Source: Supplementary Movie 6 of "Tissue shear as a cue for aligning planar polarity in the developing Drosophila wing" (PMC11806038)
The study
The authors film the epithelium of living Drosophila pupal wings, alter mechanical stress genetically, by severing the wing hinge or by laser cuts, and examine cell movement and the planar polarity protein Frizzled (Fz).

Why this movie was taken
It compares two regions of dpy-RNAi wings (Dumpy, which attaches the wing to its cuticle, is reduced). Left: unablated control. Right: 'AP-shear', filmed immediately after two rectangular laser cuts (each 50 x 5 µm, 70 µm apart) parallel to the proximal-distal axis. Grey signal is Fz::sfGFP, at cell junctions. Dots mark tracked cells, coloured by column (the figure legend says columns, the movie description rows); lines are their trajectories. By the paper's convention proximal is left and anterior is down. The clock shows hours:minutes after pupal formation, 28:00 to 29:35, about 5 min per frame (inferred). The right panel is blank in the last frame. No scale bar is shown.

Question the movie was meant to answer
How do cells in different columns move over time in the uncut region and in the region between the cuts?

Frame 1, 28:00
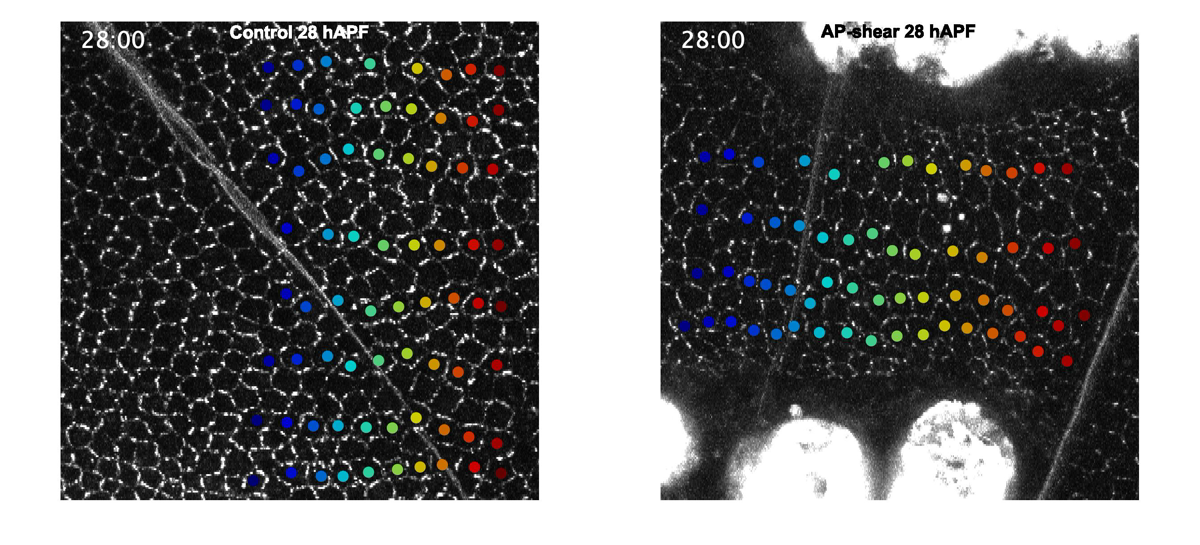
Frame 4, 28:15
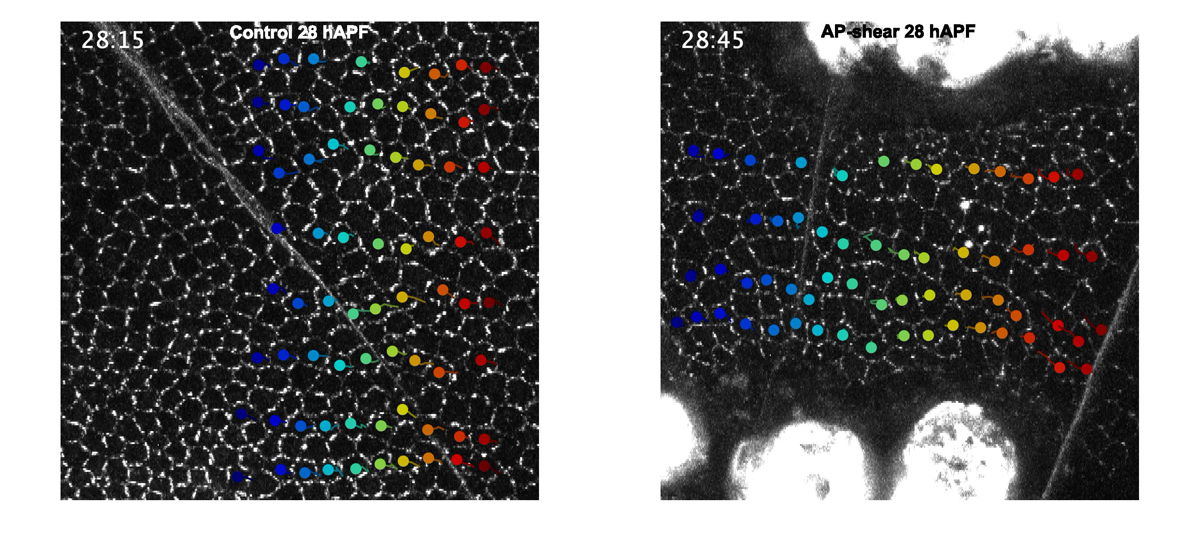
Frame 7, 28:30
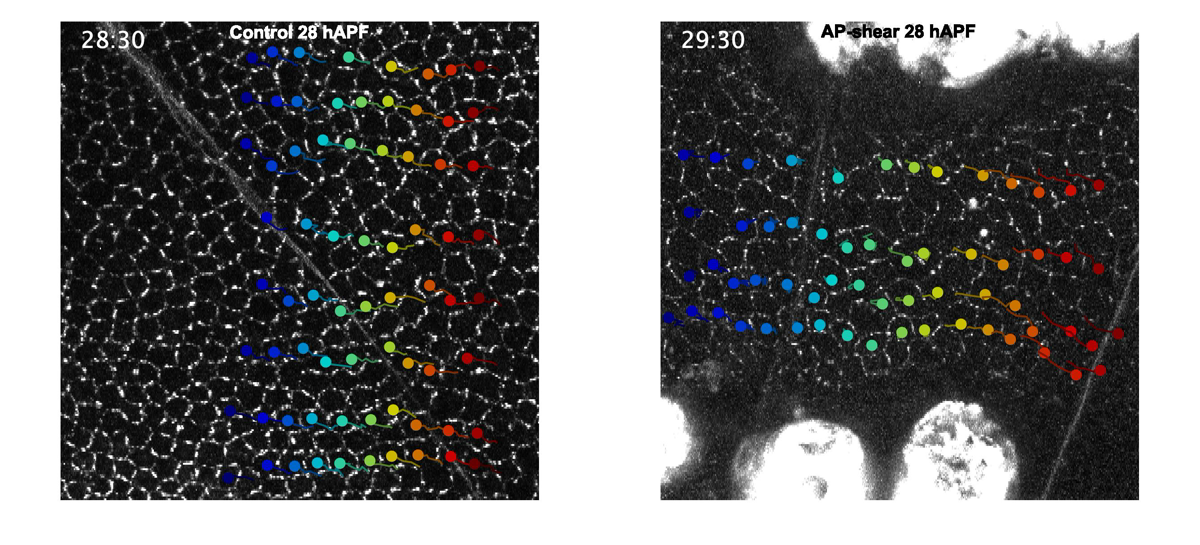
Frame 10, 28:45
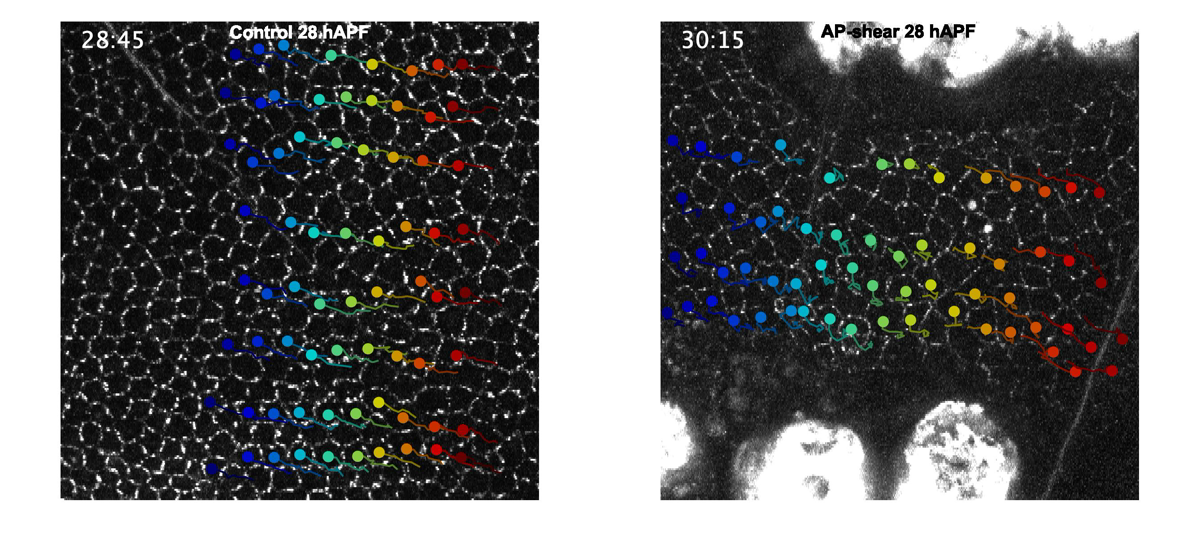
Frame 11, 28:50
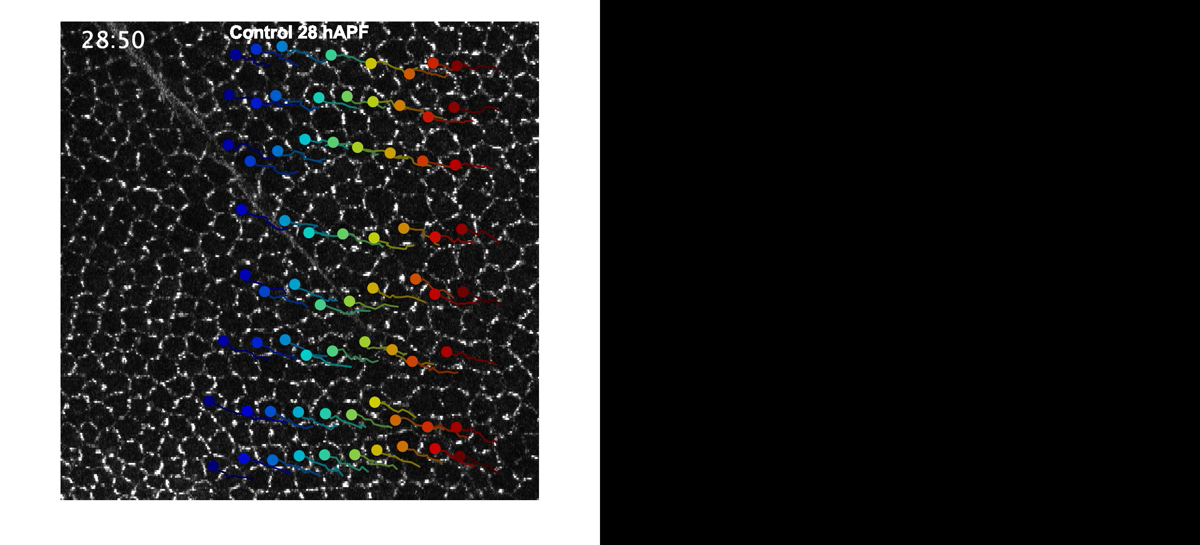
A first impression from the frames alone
The strip deforms obliquely, and its stretch axis runs toward the corners left open by offset wounds. Frames: the distal ends of the tracked rows move distally and anteriorly, while the proximal ends move proximally and, later, posteriorly, so the rows tilt by a few degrees by eye. The anterior rows also seem to shift slightly more distally than the posterior ones. Both gradients point to oblique shear rather than rigid rotation. The visible damage is offset: the posterior mass covers mainly the middle and distal part, and the anterior masses mainly the proximal and middle part. Inference: the strip may still be attached to intact tissue at its proximal-posterior and distal-anterior corners and be pulled along that diagonal. If so, part of the column pattern reflects cut placement rather than simple loss of anterior and posterior flanks. The notes treat the response as lengthening along the proximal-distal axis and do not explain the diagonal.

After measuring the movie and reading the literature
Cut wing strip mostly stretches, with slight tilt
In the one filmed wing, a strip between two staggered laser cuts lengthened mainly along the wing, with its stretch axis tilted about 11 degrees toward the two corners with no cut beside them; the authors already plot the tilt as 'AP-shear' but not the larger lengthening, and why it tilts is untested.

What could not be tested comes first. There is one AP-shear wing, no mirror-image or aligned cuts, and no z-stack of the cut edges, so the cause of the tilt stays open. The one related test went against a general rule: the two proximal-distal-shear movies use the same stagger turned by 90 degrees, with the same corners open, and both shear the opposite way (0 of 2). Movie 7 counts little, since its uncut control leans that way too.

The tilt is real in this wing. All 61 marked cells were followed through ten frames. The strip lengthens 17% along the proximal-distal axis and narrows about 6%, while its distal end swings anteriorly relative to the proximal end. The stretch axis lies 11.5 degrees [6.6, 16.0] from the proximal-distal axis, with about equal diagonal shear and rotation. All 18 proximal cells moved proximally and posteriorly; all 12 far-distal cells moved distally and anteriorly. All four rows tilted by about 4 degrees. Texture matching without the dots gives 8 degrees [2, 14], at modest match quality, and the debris is nearly still.

Some measurements weaken the reading. Anterior rows move more distally only in the first three frames, and texture matching finds the reverse overall. The proximal end does not move posteriorly in the first hour, and later shares a drift of the whole strip. The uncut region has over half the rotation rate, though much less diagonal shear. A rough neighbour-by-neighbour measure barely separates cut from control. The panels run at 15 and 5 minutes per frame.

The stagger is openly drawn: Fig. 5g outlines a posterior cut placed distally and an anterior cut placed proximally. Opposite movement of proximal and distal columns is the paper's own AP-shear measurement. The diagonal is therefore reported; the Methods passages read do not mention the stagger.

Two things remain. Stretch along the wing is the largest term here, yet the paper calls that component negligible, citing uncut wings at 24 h by the legend. And if wound contraction simply pulled adjacent columns, the swing should run the other way. That favours motion toward intact tissue at the open corners, in this wing only, at about 40%; this is inference.

Judgement: tilt and stagger seen, cause untested. The tilt is already published, and the added value is modest: this strip mainly stretches. Mirror-image and aligned cuts, with all four gradient components reported, would decide.

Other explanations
1. Wound contraction drags columns toward the wounds (the paper's mechanism). FOR: fits Movie 5. AGAINST here: simple pulling predicts proximal cells moving anteriorly; 0 of 18 do. It predicts distal cells moving posteriorly; 5 of 22 do, none at the far end. Absolute motion depends on the reference frame, but the relative swing has the wrong sign too. About 15%.

2. Background flow and rotation. FOR: same sign of duy/dx in the control and over half its rotation rate. AGAINST: control diagonal shear and stretch are much smaller, and strip mean flow is nearly nil (1.5 px in 2.25 h against 66 px in 1.58 h). The control is another wing region. About 30%.

3. Uneven adhesion to debris, vein or cuticle, or curvature lost in projection. No z-stack; untested. About 15%.

4. Rigid rotation, stage drift or tracking error. Excluded as the whole explanation by the fit, texture matching and fixed debris.

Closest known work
Nearest: PMC11806038 (source; opened passages, figures and supplements). Same wing, same tilt plotted as v_y gradient, staggered cuts drawn. Left as new: in this one wing the lengthening along PD is larger than the plotted term, the stretch axis is 11.5 deg, and the swing runs against simple wound pulling.

PMC4574473 (opened passages): separates pure from simple shear (pure shear plus rotation) in pupal wings and shows that cutting margin-cuticle attachments changes wing shape. Same decomposition and principle; no strip between two staggered cuts in the passages read.

PMC10843330 (abstract only): pupal wing mechanics and core PCP mutants; no parallel cuts in the abstract.

Seven searches returned no study of a strip between staggered cuts; this is a limited search of openly licensed papers.

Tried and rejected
- Rigid rotation, drift and marker artefacts as the whole explanation: rejected.
- Persistent row-to-row PD gradient: rejected; texture matching even gives the opposite sign.
- Quadratic fit: x and x-squared terms stand out, and uy also falls with y; no stretch-by-row interaction.
- Open-corner rule across movies: 0 of 2 PD-shear movies; Movie 7 confounded by its own control.
- Coordinates of Fig. 5 v_y profiles: unresolved. Control image v_y is about 12-19 px/h and flow-aligned speed about 45, against about 50 plotted; for the cut wing, image and rotated profiles both fit after scaling. The paper says axes were rotated to the flow, so v_y may include PD motion. Not used as evidence.
- Rough copy of the absolute neighbour-gradient measure: dvy/dx 0.38 (cut) against 0.36 (control), dvx/dx 0.42 against 0.40. So at single-neighbour, 15-min scale the cut wing hardly differs from control; the stretch and tilt are seen only as coherent gradients. Not the authors' code.
- Two script errors were rerun.

